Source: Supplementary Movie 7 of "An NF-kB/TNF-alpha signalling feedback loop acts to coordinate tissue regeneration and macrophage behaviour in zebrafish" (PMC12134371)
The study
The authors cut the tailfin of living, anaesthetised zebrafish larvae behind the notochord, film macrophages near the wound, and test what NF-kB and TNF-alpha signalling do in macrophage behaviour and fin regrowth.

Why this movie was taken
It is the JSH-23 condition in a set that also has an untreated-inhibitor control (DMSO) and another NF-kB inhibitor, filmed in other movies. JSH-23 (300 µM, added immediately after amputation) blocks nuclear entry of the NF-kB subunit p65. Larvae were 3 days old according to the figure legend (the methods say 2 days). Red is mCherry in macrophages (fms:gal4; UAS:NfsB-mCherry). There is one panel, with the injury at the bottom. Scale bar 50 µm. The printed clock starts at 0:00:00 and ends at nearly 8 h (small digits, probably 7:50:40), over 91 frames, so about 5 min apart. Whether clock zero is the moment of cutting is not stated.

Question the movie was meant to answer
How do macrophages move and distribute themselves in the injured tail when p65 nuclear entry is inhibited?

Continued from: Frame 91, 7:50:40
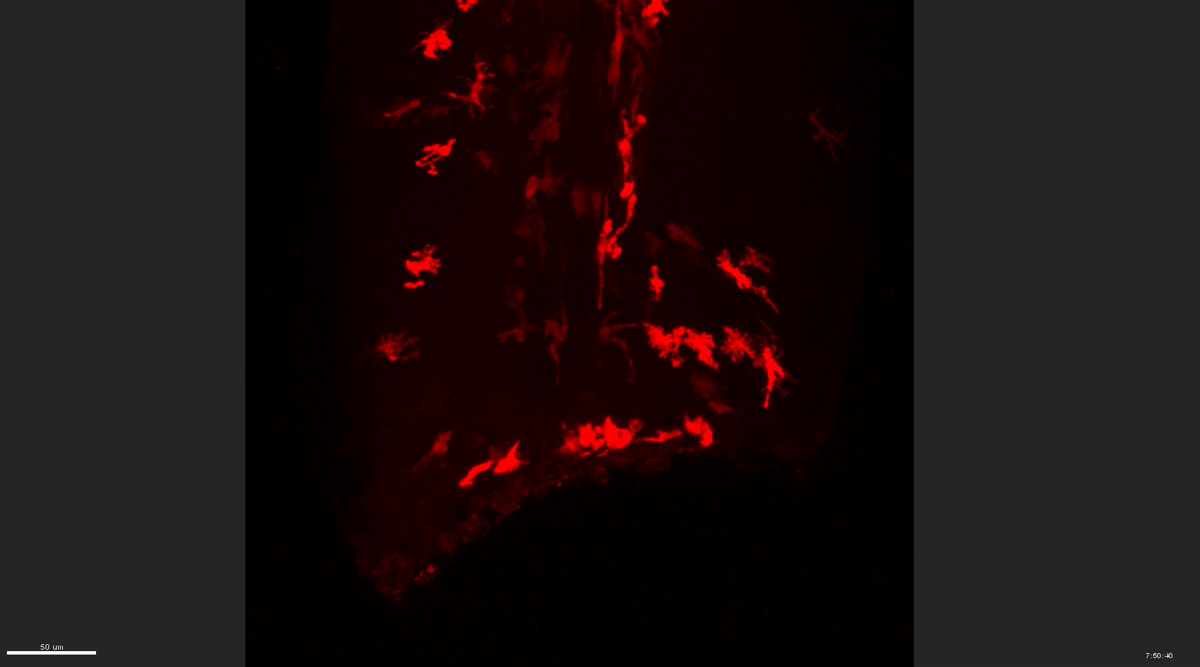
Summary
Damage cues from the cut probably draw macrophages down the trunk and into the fin fold, where they crawl by extending, gripping and retracting. At 0:00 few lay near the wound, while branched, probably resident cells occupied the fold beside the trunk tip. By 1:02 the first had travelled wound-ward, and by 2:06 others were arriving from farther up the body. From 3:50 to 5:03 macrophages came in succession, often at 3-4 µm/min, many pausing among the branched fold cells before slipping on. That site filled and cleared by 4:52; later traffic slowed (around 5:56) and resumed (6:27). Arrivals mostly stopped behind the cut, reshaping and probing neighbours. They formed a loose row by 4:52, a nearly continuous band at 6:27, and a temporary second tier at 7:08 that largely merged into the row by 7:50. The front lay 25-30 µm from the margin at about 3:08 and about 10-20 µm from it after 5:45, against a rim of rounded cells, while the row grew denser and spread sideways. Over the same hours resident cells and trunk tip slid 10-20 µm toward the fixed margin, so part of that approach may be tissue movement. The margin itself did not regrow.

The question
With JSH-23 present, macrophages still migrate toward the wound in repeated stop-and-go bursts and gather in a band just behind the cut (3:50, 6:27 and 7:50). Distribution is uneven: one flank supplies more traffic, many cells remain along the trunk and fold, and the longer flap stays nearly free of macrophages apart from one stationary branched cell at its base. In the control movie, several macrophages are already near the wound at clock zero and some stay within about 5-8 µm of the margin for its 5.5 h; here the nearest intact cells were 25-35 µm away for the first three hours. That would fit slower or more distant gathering under JSH-23, but cut shape and possibly time since cutting differ, and each condition is one larva. The movie answers the descriptive question clearly for this fish. It shows neither p65 localisation nor TNF-alpha, so it establishes only that recruitment is not abolished.

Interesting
1. Macrophages repeatedly pause at branched fold cells, then leave wound-ward (4:42-6:42). Similar slanted cells lie in the uninjured control fin, so they are probably residents; they, or the actinotrichia there, may guide or slow arrivals. The pausing is well supported; its cause is uncertain. Ablate single fold cells, image actinotrichia, and use pigment, mesenchyme and macrophage markers to identify the residents.

2. The row halts parallel to the cut, behind a granular rim of rounded cells, and barely enters the longer flap (6:27, 7:50). The rim is already present at 1:02; image compression hides it before then. It brightens about 1.7-fold by 3:08 while nearby flap tissue does not, perhaps through epidermal thickening or uptake of mCherry debris; autofluorescence is possible. An epidermal boundary, a local chemoattractant or poor access could set the row's limit. Moderately sure of the pattern. Label epidermis, image mCherry-negative siblings, and vary the cut shape.

3. Resident cells and trunk tip slide toward a margin that stays within about 2 µm (1:02-7:50). Trunk shortening after tail excision is known in larvae (PMC6167316), but tilt of the fin could mimic it. Sure of the shift, unsure of the cause. Image a membrane label in three dimensions, with and without JSH-23, and measure macrophage travel relative to tissue.

